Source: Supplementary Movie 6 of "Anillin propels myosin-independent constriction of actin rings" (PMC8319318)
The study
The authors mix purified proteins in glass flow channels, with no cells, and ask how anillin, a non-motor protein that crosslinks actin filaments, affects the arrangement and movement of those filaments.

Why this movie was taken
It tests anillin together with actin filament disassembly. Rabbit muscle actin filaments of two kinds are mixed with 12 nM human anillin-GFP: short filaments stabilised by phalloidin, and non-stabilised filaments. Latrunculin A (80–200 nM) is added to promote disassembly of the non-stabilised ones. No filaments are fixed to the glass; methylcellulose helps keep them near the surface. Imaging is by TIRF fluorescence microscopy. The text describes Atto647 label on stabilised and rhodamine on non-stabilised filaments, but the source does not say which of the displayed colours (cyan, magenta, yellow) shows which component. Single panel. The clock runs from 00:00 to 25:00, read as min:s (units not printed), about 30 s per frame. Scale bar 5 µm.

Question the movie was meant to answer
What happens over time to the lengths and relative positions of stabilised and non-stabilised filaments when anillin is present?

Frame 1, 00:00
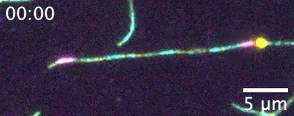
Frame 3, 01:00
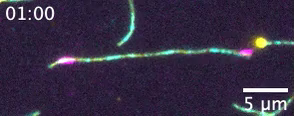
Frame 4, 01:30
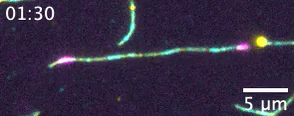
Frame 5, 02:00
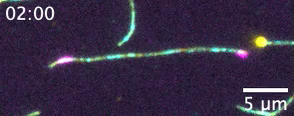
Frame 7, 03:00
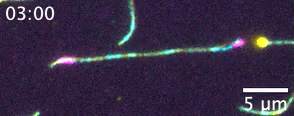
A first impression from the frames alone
A stabilised filament is carried inward by a shrinking filament end with no motor. Frames: after the long filament leaves the bright body (by 00:30), its tip withdraws about 2.4 µm by 12:00 (notes). The stabilised filament stays at the tip through large swings, keeps about the same length, and approaches label patches on the long filament whose mutual spacing stays constant. The middle stabilised filament, away from any end, does not move. Movement therefore goes with the end, not with the whole lattice slipping. Background: no myosin is present and anillin is non-motor. Inference: diffusible crosslinks re-form inward as the lattice is lost, so depolymerisation is converted into directed transport (biased diffusion or overlap-keeping).

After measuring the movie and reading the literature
A shrinking actin end carries a stable filament
As one end of a long actin filament falls apart, a short stable filament linked to it, in the presence of the non-motor linker protein anillin, moves inward with that end, as the paper itself shows and measures.

What could not be tested comes first. None of the paper's movies shows filament disassembly without anillin, or this pair without latrunculin. This movie can show that a stabilised filament moves with a shrinking end; it cannot show that anillin is required or how it works.

The motion is real in one of the three stabilised filaments of Movie 6. Relative to fixed patches on the long filament, the right one moves inward by 1.95 µm along the contour, or 2.13 µm by straight-line distance, and the long filament's tip recedes by 1.54 or 2.0 µm; both then nearly stop. Patch spacing is constant (SD 0.06 µm), drift is about 0.2 µm, the filament body does not fade, and the middle stabilised filament moves little. So this is neither lattice slip, drift nor bleaching.

Three measurements weaken the simplest telling. About 14% of the stabilised filament's signal appears in the long filament's channel. After correction the tip still recedes by 1.35-1.85 µm and the shared retreat remains (r = 0.88-0.92), but the match between individual steps disappears (detrended r 0.34 to -0.06). In the contour trace the stabilised filament moves about twice as far as the tip in the first 5 min, which the second method does not show; blur between channels affects those frames. And its contour length fluctuates widely, though without a trend in the steadier measure.

The behaviour repeats in both other disassembly movies, one filament each. In Movie 7 filament and tip both move about 3.1 µm in x (r = 0.98). In Movie 5 the filament wanders while a tail lies beyond it (r = 0.22), then follows after the tip arrives (r = 0.74), although it covers only 0.54 µm while the tip covers 1.0 µm.

The source paper reports all of this: the text gives a correlation of 0.90 ± 0.06 over 13 events, Fig. 3a is this movie, Fig. 3c-e plots distance against length, Fig. S3 shows Movie 5, and Fig. 5b and the Discussion propose overlap recovery and biased diffusion. My rate lies within the paper's 1.2 ± 1.1 monomer/s. Overlap-keeping, binding energy and a diffusion ratchet cannot be separated here, and a referee's doubt about myosin is on record.

One small caveat remains for readers of Fig. 3a. Its legend says both short filaments slide with retreating ends, but the left one keeps more than 1 µm of long filament outside it and moves only 0.5-0.7 µm, which diffusion could explain. The nearest work outside the source has anillin holding actin on shrinking microtubule ends. Nothing of the finding is new.

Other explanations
1. Whole-lattice slip or drift: excluded in Movie 6. For: nothing. Against: patch-spacing SD 0.06 µm, drift about 0.2 µm, motion about 2 µm. 0.01.
2. Bleaching or channel crosstalk imitating a receding tip. For: about 14% of magenta appears in cyan, so part of the apparent lock-step is crosstalk. Against: the tip still recedes 1.35-1.85 µm after correction and body cyan does not fade. As full explanation 0.04; as the source of the detrended correlation, likely.
3. Contaminating myosin. For: a referee doubted purity, mass spectrometry and blebbistatin dose. Against: the paper's AMP-PNP and polarity tests; stop shared with the tip and little motion of the middle filament (inference). 0.03.
4. Simple diffusion with the shrinking tip as a reflecting barrier. For: Movie 5 wanders before contact. Not separable from overlap-keeping here; a variant of the best explanation.
5. Recoil after release from the yellow body. For: fast early motion in the contour trace. Against: retreat lasts 12 min with a fixed lattice. 0.03 as the main cause.
6. Early partial overlap sliding into full overlap, the paper's Fig. 1 mechanism. For: in frames 1-8 the cyan tip lies 0.31-0.36 µm short of the stable filament's outer edge, against 0.11 later. Against: swings and channel timing blur those frames. As a contribution to the first 4 min 0.3; as the whole motion 0.03.

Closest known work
Nearest, opened: PMC8319318 (the source): same movie, same observation, same mechanism; nothing of the finding is left as new.
PMC12402178 (opened at passages): an actin filament held by anillin moves with growing and shrinking microtubule ends; differs in that the shrinking polymer is a microtubule.
PMC1936222 (opened at passages): theory of contractile stress from passive end-tracking crosslinkers on depolymerising ends without motors; differs in being theory, with end-tracking links.
PMC5788506 (not opened, abstract): disassembly-driven F-actin contraction in starfish oocytes; a network in cells.
Lansky et al. 2015, Cell (not opened, listed as a reference): diffusible crosslinkers in microtubule networks.

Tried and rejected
First script failed on an import. First contour trace cut off the right tip; redone. Yellow-channel tip was too noisy early (r = 0.62). The detrended contour correlation (0.53) was withdrawn as evidence of step-by-step coupling after the crosstalk test. Constancy of stable-filament length 'to about 0.1 µm' was withdrawn: the contour range is 0.83-1.72 µm. Movie 4 (no anillin, about 80 s) and Movie 1 (no disassembly, 4 min) were only viewed. Literature searches found nothing closer than the source.

